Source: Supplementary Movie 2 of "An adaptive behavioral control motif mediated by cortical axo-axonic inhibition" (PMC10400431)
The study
The authors train head-fixed mice to find a hidden reward spot on a textured, air-floated ball, image neurons in layer 2/3 of the premotor cortex (M2) with a two-photon microscope, and test how different cell types contribute by silencing them.

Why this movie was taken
It accompanies the experiment in which output from M2 excitatory neurons is blocked. Two panels side by side: left, "Control"; right, "CaMKII-TeTxLC", C57BL/6J mice injected in M2 with viruses that make CaMKII-driven Cre switch on tetanus toxin light chain, which stops presynaptic vesicle release, and the calcium sensor GCaMP6s. GCaMP6s gets brighter when calcium rises, an indicator of neuronal activity. The control is probably a mouse expressing GCaMP6s under the hSyn promoter without toxin; this is not stated for the movie. Signal is shown in false colour, apparently dark blue for low through green, yellow and red to white for high; no colour scale is given. Frame interval, playback speed and scale bar are not given, nor is what the mice are doing at each moment.

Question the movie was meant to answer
What do calcium signals look like across space and time in M2 neurons with and without tetanus toxin light chain in excitatory cells?

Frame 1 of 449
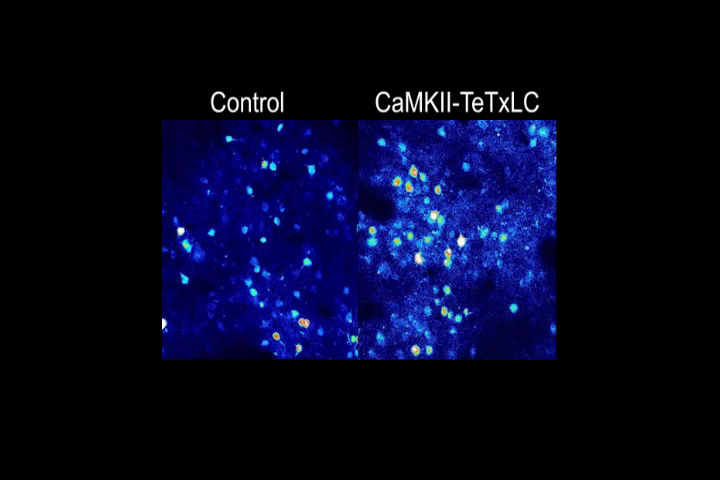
Layer 2/3 of M2 is a local network in which excitatory pyramidal neurons drive one another, inhibitory interneurons and more distant targets, while the interneurons restrain them. When a neuron fires, calcium enters through voltage-gated channels and GCaMP6s brightens, decaying over roughly a second or more, so each soma reports a smoothed version of its spiking. Tetanus toxin light chain cleaves synaptobrevin, the vesicle protein needed for transmitter release. A poisoned pyramidal cell can therefore still receive input, spike and load with calcium, but it should no longer drive its partners. The experiment asks what activity remains when that output is lost: local excitation should fall, but so should the recruitment of inhibition, so the net effect is not obvious.

At this moment both networks hold a sparse set of bright somata among many dim ones. The toxin-expressing field has a cluster of very bright cells and a stronger diffuse haze between somata, probably neuropil and out-of-focus cells; the large dark gaps are probably blood vessels. Calcium signal clearly persists in this field, but one frame cannot separate active cells from those with high sensor expression or raised resting calcium, and display scaling may differ between panels. Changes over time must settle that.

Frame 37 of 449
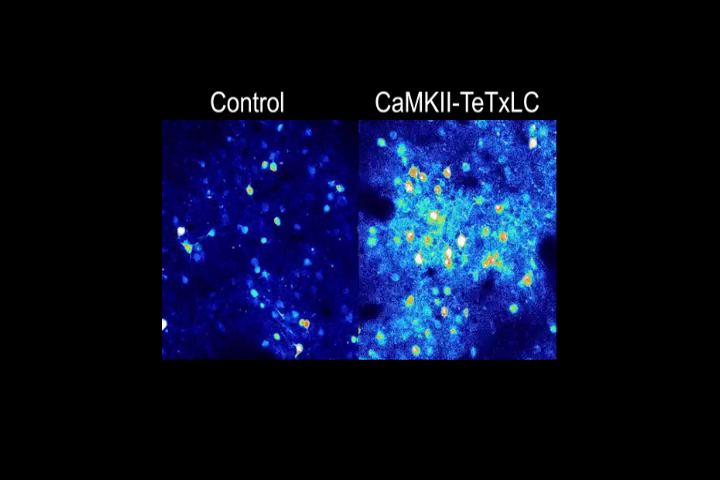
Neurons in the toxin-expressing network are becoming active together: two episodes of shared calcium rise occur here, against mostly staggered, cell-by-cell activity in control. In the first, upper cells brighten along with the surrounding neuropil and fine dendrites, then the haze fades while several somata stay bright. By now a larger rise fills the central neuropil and recruits a group nearer the right-hand vessel, while some cells from the first episode have dimmed. That changing membership and the steady vessel outlines argue against focus drift alone. In control, one soma and its dendrites light up and slowly fade, and other cells brighten later over a dark background.

Poisoned pyramidal cells can hardly be driving one another, so the common drive probably comes from long-range axons or unpoisoned local cells, perhaps acting on neurons whose inhibition has weakened because interneurons lost their excitatory input. Behavioural state could also differ. The persistently white soma is saturated on this display, so its activity is unreadable.

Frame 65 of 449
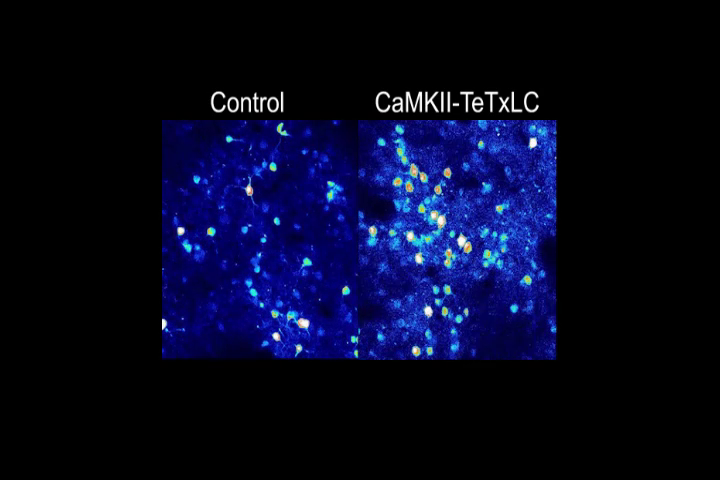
The shared rise in the toxin-expressing network slackens briefly, then returns as a surge that takes in almost the whole field. Calcium rises first in the lower neuropil, including the dark lower-right corner, and in the next image floods the upper field, most strongly beside the left-hand vessel, where about two thirds of somata step up together. Early and late parts meet along a line across the whole width, as expected if the laser scans top to bottom while activity begins partway down, so this order need not mean spread through tissue. The haze then falls, with one small second rise, while many somata stay bright. Thin dendrites and axons, with their high surface-to-volume ratio, probably clear calcium faster, though prolonged somatic firing or saturated sensor could also contribute. Poisoned axons can still load with calcium when they spike, so bright neuropil does not show that transmission persists. A lower neuron saturates with the surge and stays saturated, so its radiating dendrites stand out as the haze clears; two neighbours brighten only with the second rise.

Control is less strictly staggered than I suggested: several distant neurons, including a lower group with lit dendrites, brighten within a few frames of one another, and a central neuron follows later. Its neuropil nevertheless stays dark, so the clearer difference is the field-wide neuropil surge, although display scaling and sensor expression may exaggerate it.

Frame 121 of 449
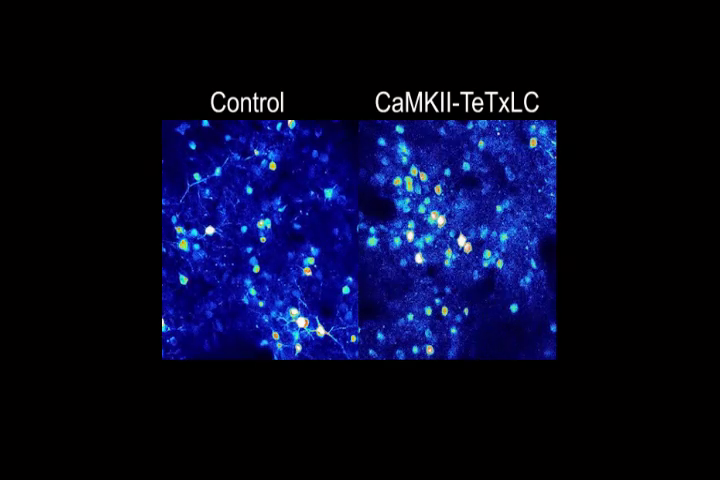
The toxin-expressing network goes through three more shared calcium rises, all smaller than the last, and then quiets. The first spreads through the lower and central neuropil and reaches the upper-left somata. After a decline, a brief surge loads the neuropil and somata beside the left-hand vessel and along the upper left, while the lower neuropil barely joins. A third, weaker rise follows before the haze drains, strongest in the centre and toward the right. So the share taken by each region changes from one event to the next, which suggests inputs that reach different subsets of cells, or uneven inhibition. As the haze drains, the brightest somata stay high, but one long-saturated soma near the upper edge dims, so its brightness was not simply fixed high expression.

Control moves the other way. A lower neuron fills its soma and branching dendrites, a neighbour follows, then a left-hand cell and a long process, probably dendritic, light up. Calcium probably enters these dendrites with backpropagating spikes. Fine processes brighten more widely too, as a slow, small rise rather than a surge, so control neuropil can also be recruited, though a slight focus shift may contribute. Shared activation therefore is not unique to toxin.

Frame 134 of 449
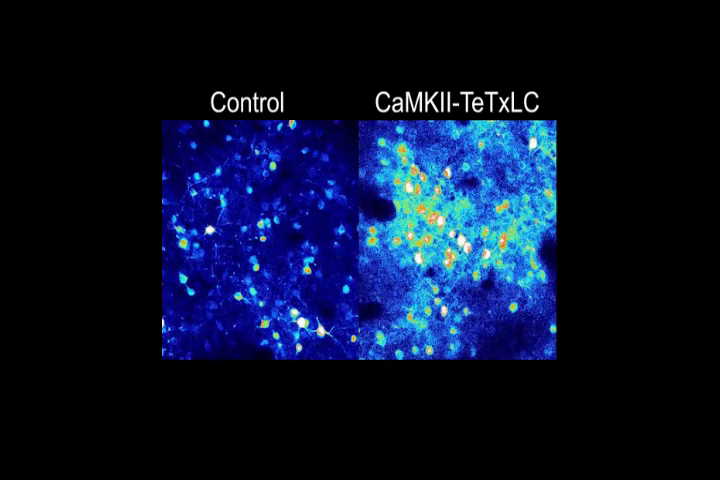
The toxin-expressing network falls nearly quiet, then ignites in two steps. Within a few frames, calcium fills the upper-left somata and a mesh of fine processes. After a brief plateau, a larger rise sweeps the neuropil between the left- and right-hand vessels and brings in cells that had been dim, including one beside the central upper vessel. Vessel outlines hold steady, so defocus is an unlikely cause. The lower neuropil joins this time, more weakly, and the lower-right corner, which rose clearly in the strongest earlier surge, gains little, so regional participation varies between events. Because poisoned cells should amplify one another poorly, the second step probably reflects stronger incoming drive or a further loss of inhibition, although unpoisoned cells could contribute.

Control passes activity between individuals instead. The lower group's dendrites and the upper-left process fade, a neuron with a long process lights up, and a few scattered lower cells follow. Its neuropil shows no comparable surge.

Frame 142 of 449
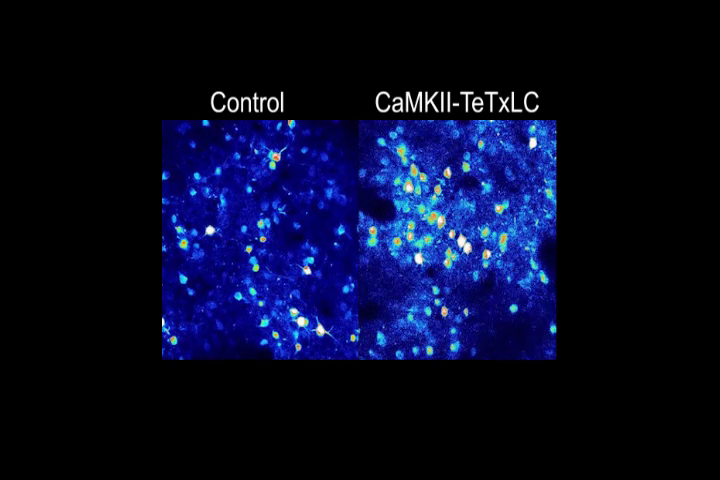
The shared drive onto the toxin-expressing network stops, and calcium drains from it. The decline is smooth, with no second surge, as expected when common input ends and pumps and buffers clear calcium. The lower neuropil empties ahead of the region between the vessels, but top-to-bottom scanning would make the lower field look slightly advanced, so a true regional difference is uncertain. Somata again outlast the neuropil: the central bright cells stay saturated, while many others dim only modestly. Some neurons move against the tide. A pair just above the central upper vessel brightens early in the decline and stays lit, and a small process to the right of that vessel appears soon after. These cells therefore have input or excitability of their own; blocking excitatory output has not locked the whole population to one rhythm.

Control continues its cell-by-cell recruitment. An upper neuron fills its soma and radiating dendrites within a few frames, a lower-left cell follows, then a central one, while the neuropil stays dark. Such isolated dendritic filling probably reflects a burst of spikes invading that cell's own dendrites.

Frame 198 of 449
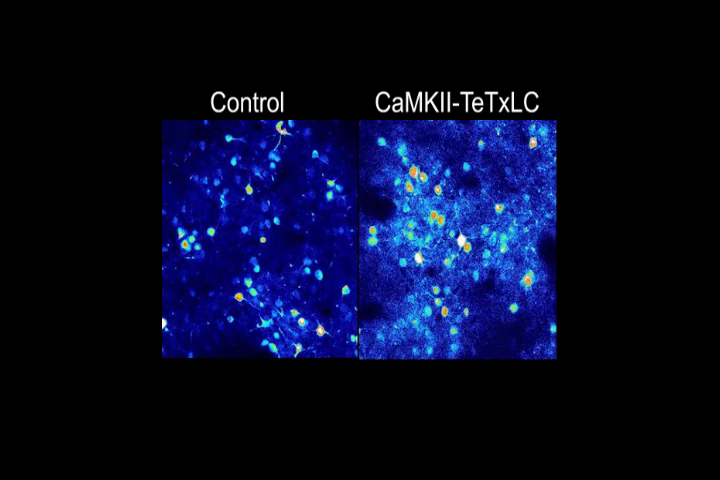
The toxin-expressing network gets one more push and then lapses for a long stretch. After the earlier haze has drained, neuropil beside the left-hand vessel and across the centre brightens again, to a bit under half the height of the previous surge, and bright somata follow. The haze then ebbs gradually, with only faint bumps, while most somata dim step by step. As it ebbs, a lower neuron fills its soma and radiating dendrites, then fades, a cell firing with little support from the field. Later in the lull a soma near the right-hand vessel lights up and stays bright. At the end haze returns in the lower neuropil and between the vessels, and several somata start to rise with it; one image cannot say whether this is weak input or the start of a larger event.

Control recruits in local groups: left-hand neighbours brighten together, then the lower group lights a mesh of dendrites that persists, and an upper cell with a long process follows. My contrast of dark control neuropil with toxin haze was therefore too stark; control processes are recruited too, but locally.

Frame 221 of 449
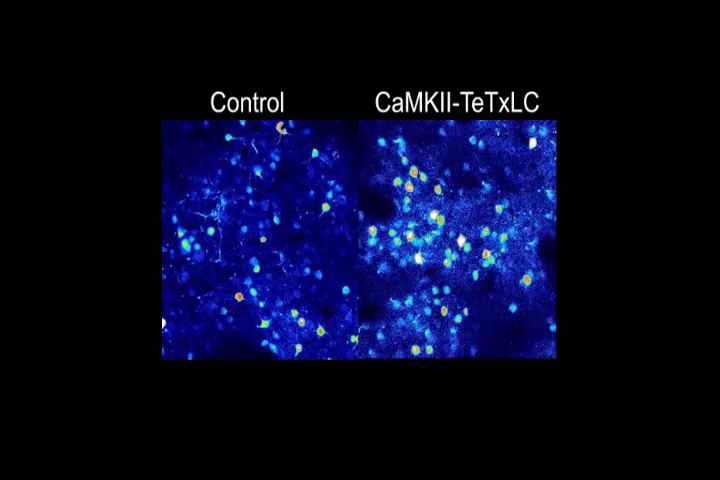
The haze that had just begun to return grows into one of the toxin-expressing network's strongest shared activations. Over a few images calcium floods the neuropil between the vessels and below them, and dozens of somata that had been dim brighten with it. Somata and the neuropil around them rise together as far as this movie can resolve, so it cannot show whether dendritic input, incoming axons or somatic spiking came first. The lower neuropil, so often a weak partner, joins strongly this time and then empties ahead of the centre, although top-to-bottom scanning exaggerates that order. Somata again outlast the haze. The upper-right soma stays saturated to the end, probably from continued firing, though saturation could hide a slow decay.

Control shows no matching surge. A branching process on the left lights along its main shaft, then its side branches, without an obvious bright soma, so it is probably dendrite of a cell whose body is dim or outside the plane. The lower dendritic mesh fades, and late on a right-hand neuron and a few scattered processes brighten.

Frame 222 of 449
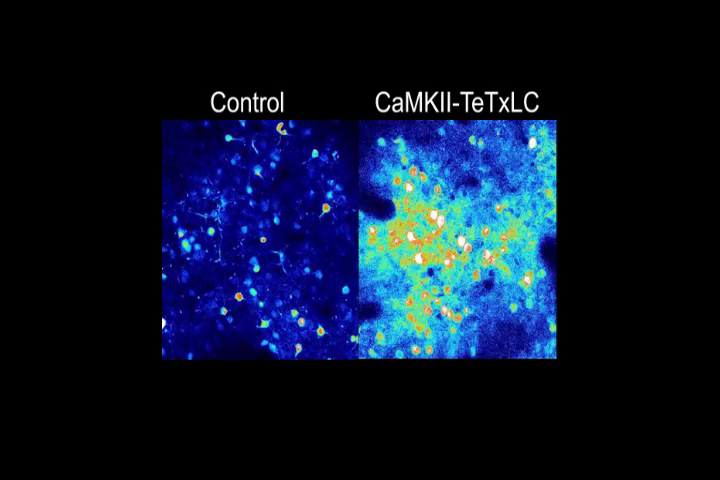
The toxin-expressing network ignites almost as a whole. Between one image and the next, calcium floods the neuropil from the upper field to the lower cells, most intensely beside the left-hand vessel and between the vessels, and about nine in ten somata brighten with it. Even the usually dark lower-right corner more than doubles on this display, as in the strongest early surge, so it probably holds some sensor. Only the topmost strip stays behind. Vessels stay black and the cells keep their positions, which argues against stray light or defocus.

A rise this abrupt and broad suggests tightly synchronous input and spiking, with calcium entering dendrites and axons at once, although the unknown frame interval leaves its true speed open. Poisoned cells should not spread it by releasing transmitter, so shared long-range input meeting weakened inhibition remains my best guess; incomplete silencing is another possibility. Neuropil and somata rise together here, so their order cannot be resolved.

Control barely changes: a right-hand neuron, a lower-left cell and a central process brighten individually.

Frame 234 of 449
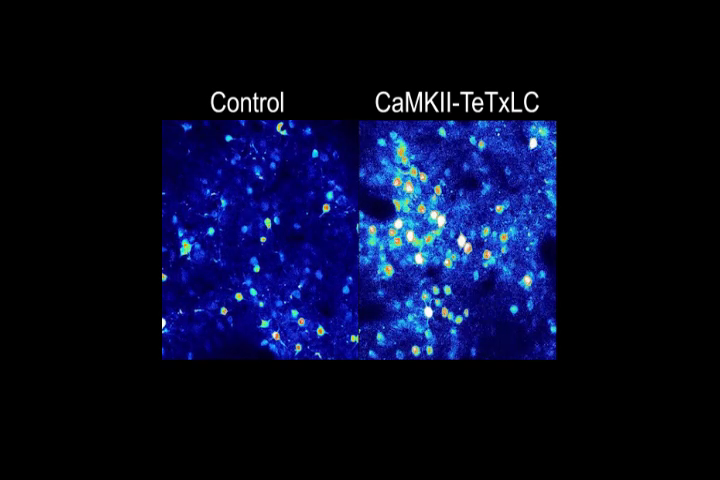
The toxin-expressing network tops out and loses its shared drive, and calcium drains region by region. At first the topmost strip and upper-left chain of somata still climb while everything below begins to fall; because the image is probably scanned from the top, that part of the order may be a recording effect. The upper-left neuropil and its chain then hold on longer than the neuropil at the same height toward the right, which scanning cannot explain, so local differences in input or remaining inhibition could. Somata beside the left-hand vessel stay saturated after the haze around them collapses. A lower neuron saturates as its surroundings dim, and its radiating dendrites stand out, which suggests continued spiking of its own. About half of the movie's frames are repeats, so the apparent hold at the peak is not a plateau of activity; the ignition itself did fall between two successive distinct images.

In control, a soma at the head of the left-hand branching process lights up briefly, so that process probably belongs to it. A central neuron and a lower cell with lit dendrites follow, then a left-hand cluster, again without a neuropil surge.

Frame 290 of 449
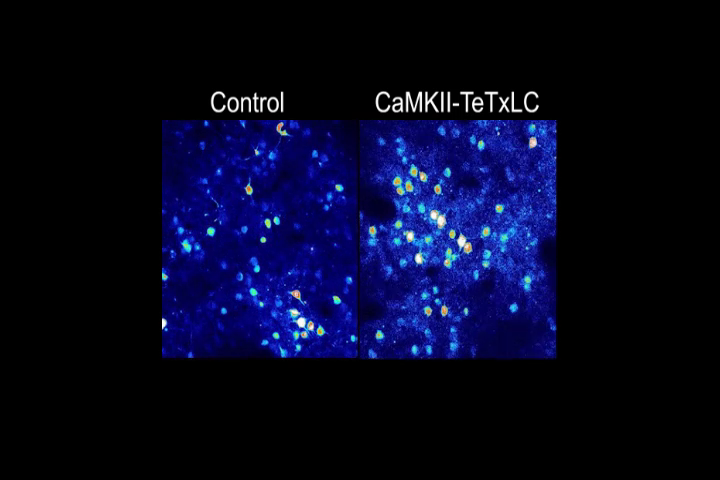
The toxin-expressing network finishes draining, then is driven again with a different membership. Even its saturated somata dim as the old event ends, so they too follow calcium down. Haze then returns between the vessels and one upper-left soma brightens strongly, before a larger surge fills the central and upper-right neuropil and its fine processes. A soma beside the persistently bright central pair joins, whereas the uppermost left-hand chain, prominent last time, barely responds. Changing input or inhibition probably selects different cells each time. The haze soon collapses while most recruited somata stay bright.

Control now produces its own compact surge. A lower neuron fills its soma and radiating dendrites, then neighbours join in a dense dendritic mesh, while a distant upper cell lights long processes. The mesh fades but the somata stay lit, and an upper-left neuron follows. Slower somatic decay is therefore not specific to toxin; it probably reflects compartment size, sensor kinetics or continued spiking. Control neuropil can surge too, so the clearer contrast is how far the surge spreads.

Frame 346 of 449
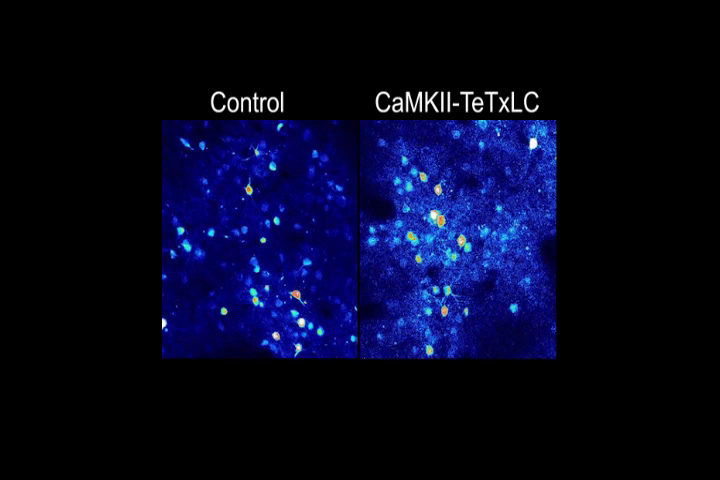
The toxin-expressing network comes down from its last surge and is driven twice more, weakly. Most somata dim step by step, including several that had been saturated, as expected when shared input lapses and calcium is cleared. A modest rise then fills the central and upper-right neuropil and brings up a cell beside the persistently bright central pair and two near the upper edge, while the lower neuropil barely joins. It soon drains. In the second, haze returns in the left-central and lower neuropil, two neighbouring lower neurons brighten amid a mesh of radiating dendrites, and the distant upper-right soma saturates. Most other somata keep dimming, so the drive probably pushes only selected cells to strong firing.

Control again recruits local groups. A lower cell saturates within a dense dendritic mesh, then two upper neurons light their dendrites as that mesh thins. Both meshes soon fade while key somata stay bright. With toxin events this small, the two networks look more alike here, so the difference lies mainly in the occasional broad surges.

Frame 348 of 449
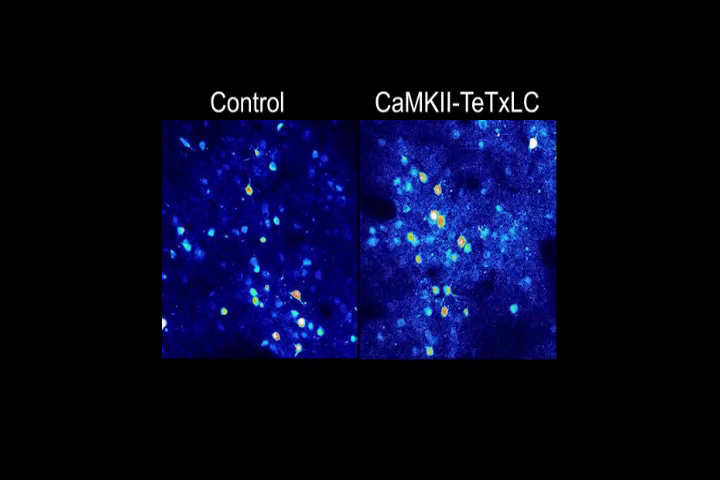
Neither network changes clearly over this interval. In the toxin-expressing field, the weak second event has at most begun to wane: the lower neuropil and some fine processes dim very slightly, while the two neighbouring lower neurons keep calcium in their somata and radiating dendrites, and the saturated upper-right soma stays bright. That dimming is no larger than ordinary flicker, and image compression also seems to smooth the haze, so I would not call it clearance yet.

No new cell joins, which is consistent with the drive having recruited only a selected few, but the interval is too brief to exclude later recruitment. Control likewise holds its active lower group and the two upper neurons at nearly the same level. With GCaMP6s decaying slowly, such persistence does not require ongoing spiking in either network.

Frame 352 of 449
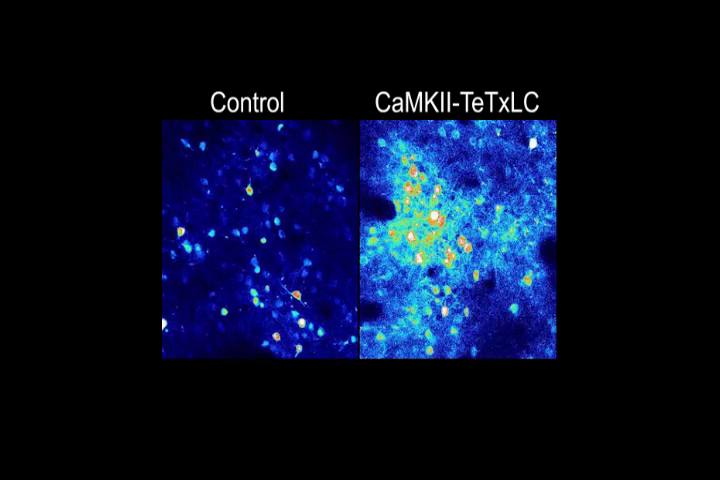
The toxin-expressing network is driven again, in a rise that spans two distinct images. Calcium first rises in the central and lower neuropil, while a cell beside the small vessel between centre and right brightens from near-invisibility. A much stronger surge then fills the neuropil from the upper-left field down past the left-hand vessel. The uppermost left-hand chain of somata, which barely responded in an earlier surge, now lights up strongly, so those cells remain excitable and their silence then probably reflected missing input or stronger inhibition. The lower pair of neurons hardly changes and the lower-right corner stays fairly dark, so recruitment is broad but still uneven.

In the first image nothing rises above a level that runs across the whole field, the pattern expected if input began while the laser was partway down. The late arrival of the chain therefore need not be a biological delay. The central neuropil, however, rises in both images, so drive did grow, through more long-range input or failing inhibition; poisoned cells should add little by releasing transmitter.

Control shows only individual changes: a left-hand soma saturates, and a lower neuron lights a long process, probably a dendrite invaded by its own spikes. Its neuropil stays dark.

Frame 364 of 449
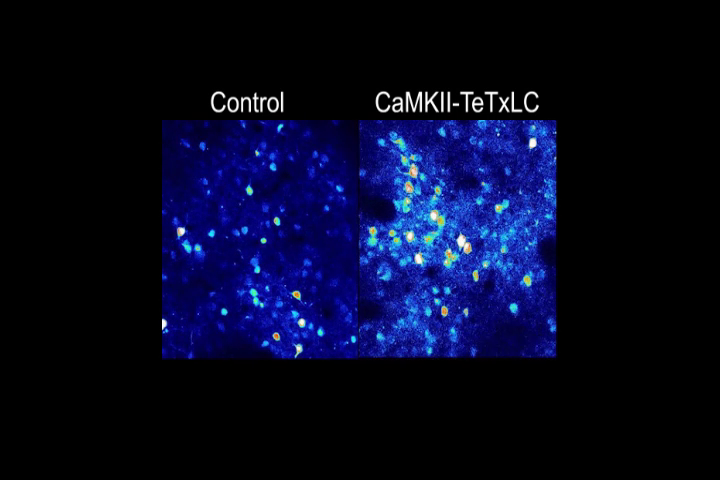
The toxin-expressing network tops out and then loses its shared drive. The surge climbs briefly further: the upper-left chain brightens, and two adjoining somata between the centre and the right-hand vessel reach saturation together. Calcium then drains steadily from the neuropil. The lower field empties early, to a degree that scanning order may exaggerate, while the neuropil around the chain and beside the left-hand vessel holds longest and was also the most strongly loaded. As the haze thins, the proximal dendrites of chain cells stand out, which shows those cells were themselves loaded rather than merely sitting in bright neuropil.

Of the adjoining pair, one soma stays near saturation to the end and the other dims a little, while the central-left somata and lower neurons dim more. Continued spiking in the pair is possible, but a saturated display could equally hide a slow decay. Their near-simultaneous rise suggests common input, since poisoned cells should barely excite each other.

In control, the long lower process fades while its soma stays lit, and late on a central neuron brightens alone, without neuropil recruitment.

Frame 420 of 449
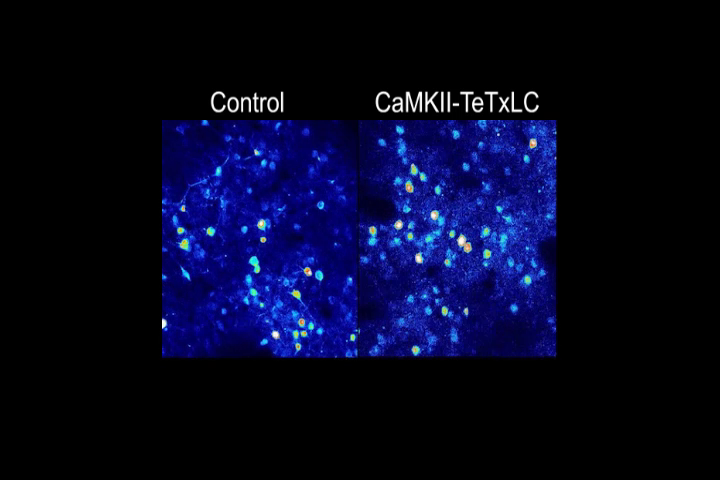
The toxin-expressing network builds up into two broad surges in succession, then quiets. After further draining, calcium returns slowly to the central and lower neuropil. The first surge fills the centre, the lower field and especially the neuropil and a group of somata toward the right-hand vessel, and lights a soma under the left-hand vessel. The haze falls back by roughly half, then a second surge of similar height fills the centre and lower left, and many of the same somata reach their maximum. The lower-right corner stays dark both times and the upper-left chain joins only modestly. Such a slow build-up before the abrupt rises suggests growing input, perhaps as inhibition weakens. Each surge rises within a few frames; the last haze takes many more to drain, and somata dim more slowly still. One of the adjoining pair saturates fully with the surges and dims after them, so it probably follows shared drive.

Control becomes more active as the toxin field empties. A lower-central group lights first, then an upper neuron fills its radiating dendrites. A long branching process on the upper left and a lower dendritic mesh follow, with many somata lit at the end. Control can therefore recruit widely too, but as separate groups and resolvable processes rather than a dense neuropil surge.

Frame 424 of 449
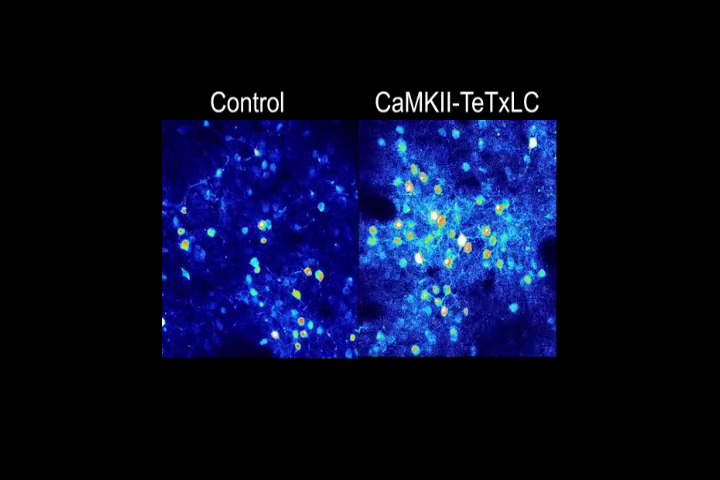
The toxin-expressing network, quiet only a few frames earlier, is driven into another shared activation that builds over two distinct images. First, calcium rises in the central, right-hand and lower neuropil, and a dim cell touching the saturated central soma lights up. The next image fills the neuropil between the vessels more strongly and reaches the upper left. It also brings a cell toward the right-hand vessel close to saturation and adds a neuron to the lower cluster, whose radiating dendrites now stand out. The lower-right corner stays dark.

The pause between the two is a repeated frame, so this is one continuing rise, not a plateau and a second step. Cells seen only in the second image may have higher thresholds, but those in the upper field may simply have been scanned before the drive arrived. The quick return suggests that the preceding quiet reflected lost input more than lasting refractoriness, with poisoned cells still excitable.

Control shows no matching surge. One right-hand neuron beside an already active cell brightens, while the upper-left branching process fades and the lower group holds its calcium.

